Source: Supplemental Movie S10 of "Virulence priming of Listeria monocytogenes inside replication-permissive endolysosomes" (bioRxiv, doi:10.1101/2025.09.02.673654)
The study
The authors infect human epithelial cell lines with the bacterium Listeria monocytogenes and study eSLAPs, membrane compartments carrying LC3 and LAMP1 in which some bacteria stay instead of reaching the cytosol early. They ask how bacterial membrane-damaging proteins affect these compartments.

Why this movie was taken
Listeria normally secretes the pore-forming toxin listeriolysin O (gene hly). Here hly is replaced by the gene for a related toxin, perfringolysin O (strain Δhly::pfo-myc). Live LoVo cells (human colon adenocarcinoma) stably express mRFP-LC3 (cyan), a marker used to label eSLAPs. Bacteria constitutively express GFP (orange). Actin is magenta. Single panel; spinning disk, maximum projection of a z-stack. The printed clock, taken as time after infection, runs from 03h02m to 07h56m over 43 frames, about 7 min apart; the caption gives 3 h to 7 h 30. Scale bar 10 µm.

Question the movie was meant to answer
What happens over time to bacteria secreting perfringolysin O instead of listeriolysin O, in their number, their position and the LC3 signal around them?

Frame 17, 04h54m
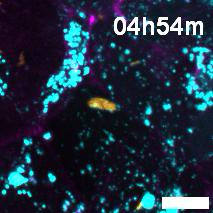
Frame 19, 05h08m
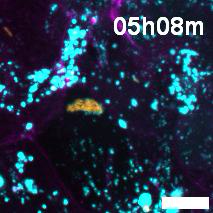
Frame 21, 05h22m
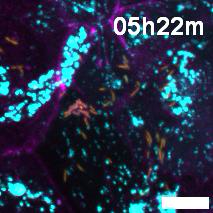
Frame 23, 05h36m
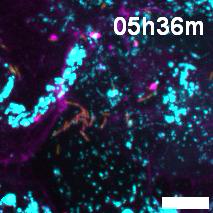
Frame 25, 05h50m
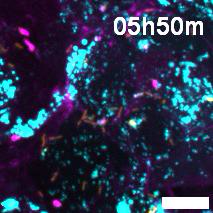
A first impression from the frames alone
A confined colony bursts within one interval, scatters rods up to about 20 µm, and its remnant carries actin at once. Seen: a closed oval at 05h15m is a jagged remnant with roughly twenty separate rods at 05h22m. The remnant already overlaps actin, while most distant rods carry little and show no tails. Known: ActA recruits actin once bacteria meet cytosol, and actin comets push bacteria far more slowly than a pressure release could. Inference: the bacteria were held under load or tightly packed and the membrane failed abruptly, so perfringolysin O allowed over two hours of growth and then all-or-none release. The actin on the remnant could mean ActA was already displayed before rupture, or that small leaks let actin in earlier.

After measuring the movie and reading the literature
Bacterial vacuole opens; near bacteria gather actin first
One packed vacuole of Listeria making a substitute toxin comes apart between two frames taken 7 minutes apart, with actin at once on the bacteria that stay and on few of those that scatter; the authors already print this opening and explain the quick actin, and whether the bacteria were shot out or drifted out cannot be settled at this frame rate.

What could not be tested comes first: there is one opening of one perfringolysin O vacuole, at 7-min frames, without a cytosol-access marker and without ΔactA bacteria. How the bacteria move is therefore inference.

The event itself is real. The colony grows as a compact oval from about 5 to 17 µm2. Between 05h15m and 05h22m it becomes a jagged 6 µm2 remnant, and separate objects rise from 1 to 18, up to about 20 µm away. Summed bacterial signal is roughly conserved as its area doubles and the surroundings are continuous, so a splice or a hidden second vacuole is unlikely. Actin on the colony is at background until 05h15m and raised on the remnant at 05h22m; 8 of 11 distant objects have none.

Is it a burst? In the other movies, all with listeriolysin O, 4 of 4 eSLAPs open in steps. In S14 both colonies are still compact in the first frame in which a cytosolic reporter binds the bacteria; the farthest rods are then at about 12, 17 and 22 µm over some 12 minutes. S12 and S8 also show a clustered group first. Distant rods in S14 keep changing place later, when no pressure is left, and one rod seems to move sideways within one z-stack. Seven-minute sampling could make such a process look explosive. Against this, rods in S10 reach 20 µm in 7 min or less, farther than S14 rods at a similar time, so a faster release in this strain remains possible. I keep ejection at about 20%.

The prompt actin is what the paper explains. ActA is found in 92% of eSLAPs, and actin arrives a median 10 min after escape, within about 2.5 min for a quarter of bacteria, measured in wild type. The alternative that actin leaked in earlier is not supported, because none is seen beforehand. Fig 3F prints the very frames, and the group's 2020 paper describes rupture, released tension and dispersal.

What I did not find in print is spatial: soon after opening, near bacteria carry actin and far ones mostly do not, in S10 and S14. This is an association in two movies. It weakens with time, since more far objects become positive, and a tangle adds up actin in projection. Delay or crowding may explain it. Tracking single rods every few seconds, with and without ActA, would decide.

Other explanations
1. Abrupt ejection under load: about 20% as main transport in S10. For: single 7-min interval, 20 µm reach, faster than S14; the 2020 paper's legend mentions released membrane tension. Against: 4 of 4 eSLAPs in listeriolysin O strains open in steps and rods go on moving afterwards. A small recoil is not excluded.
2. Actin entering by small leaks before opening: about 5%. For: eSLAPs are permeated throughout (galectins). Against: colony actin not above background to 05h15m; CBD absent until opening in S14.
3. Actin-tail transport of far rods: about 15%. For: 3 of 11 far objects have actin, some S14 rods trail it. Against: 8 of 11 do not.
4. Rods from another vacuole or depth: about 10%. For: rods also vanish from view by frame 22. Against: none in that cell in frames 14-20 and orange signal nearly conserved.
5. Splice, focus or display change: about 2%; neighbouring structures are continuous.
6. Diffusion, host-cell flow or swimming of actin-poor rods: cannot be told apart here.
7. Actin contrast by crowding: a tangle sums several rods and shared actin in projection and near a junction, single rods do not; about 40% that this makes much of the near-far contrast.

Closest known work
Nearest opened: the source preprint 10.1101/2025.09.02.673654 (passages, Figs 2, 3, 6): same event in pictures and same actin explanation; timing for wild type only, no spatial analysis.
PMC7580998 (same group, 2020; passages opened): eSLAPs last hours, rupture, bacteria disperse through LoVo cells; CBD stays out until rupture; legend: 'membrane tension was released and bacteria dispersed into the cytoplasm'. Differs: no PFO, and no relation of actin to dispersal in the passages read.
PMC7416114 and PMC8746789: search listing only, not opened.
Left as new: only a possible near-far difference in early actin (1 PFO colony, 1 wild-type movie).

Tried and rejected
First S14 unmixing sampled the wrong pixels; its numbers are discarded and redone, with the CBD step at 06h45m as positive control. Clustered actin in S14 is an area-weighted mean of blobs, not per rod. Rod counts after frame 23 in S10 are unreliable (LC3 puncta and actin clumps overlap), so later far-actin values are weak, though they go against lasting sorting. S9 actin not scored because LC3 vesicles cover the eSLAPs. No single-rod tracking. Searches for PFO in place of listeriolysin O and for actin-free movement gave no matching paper; titles and abstracts only.

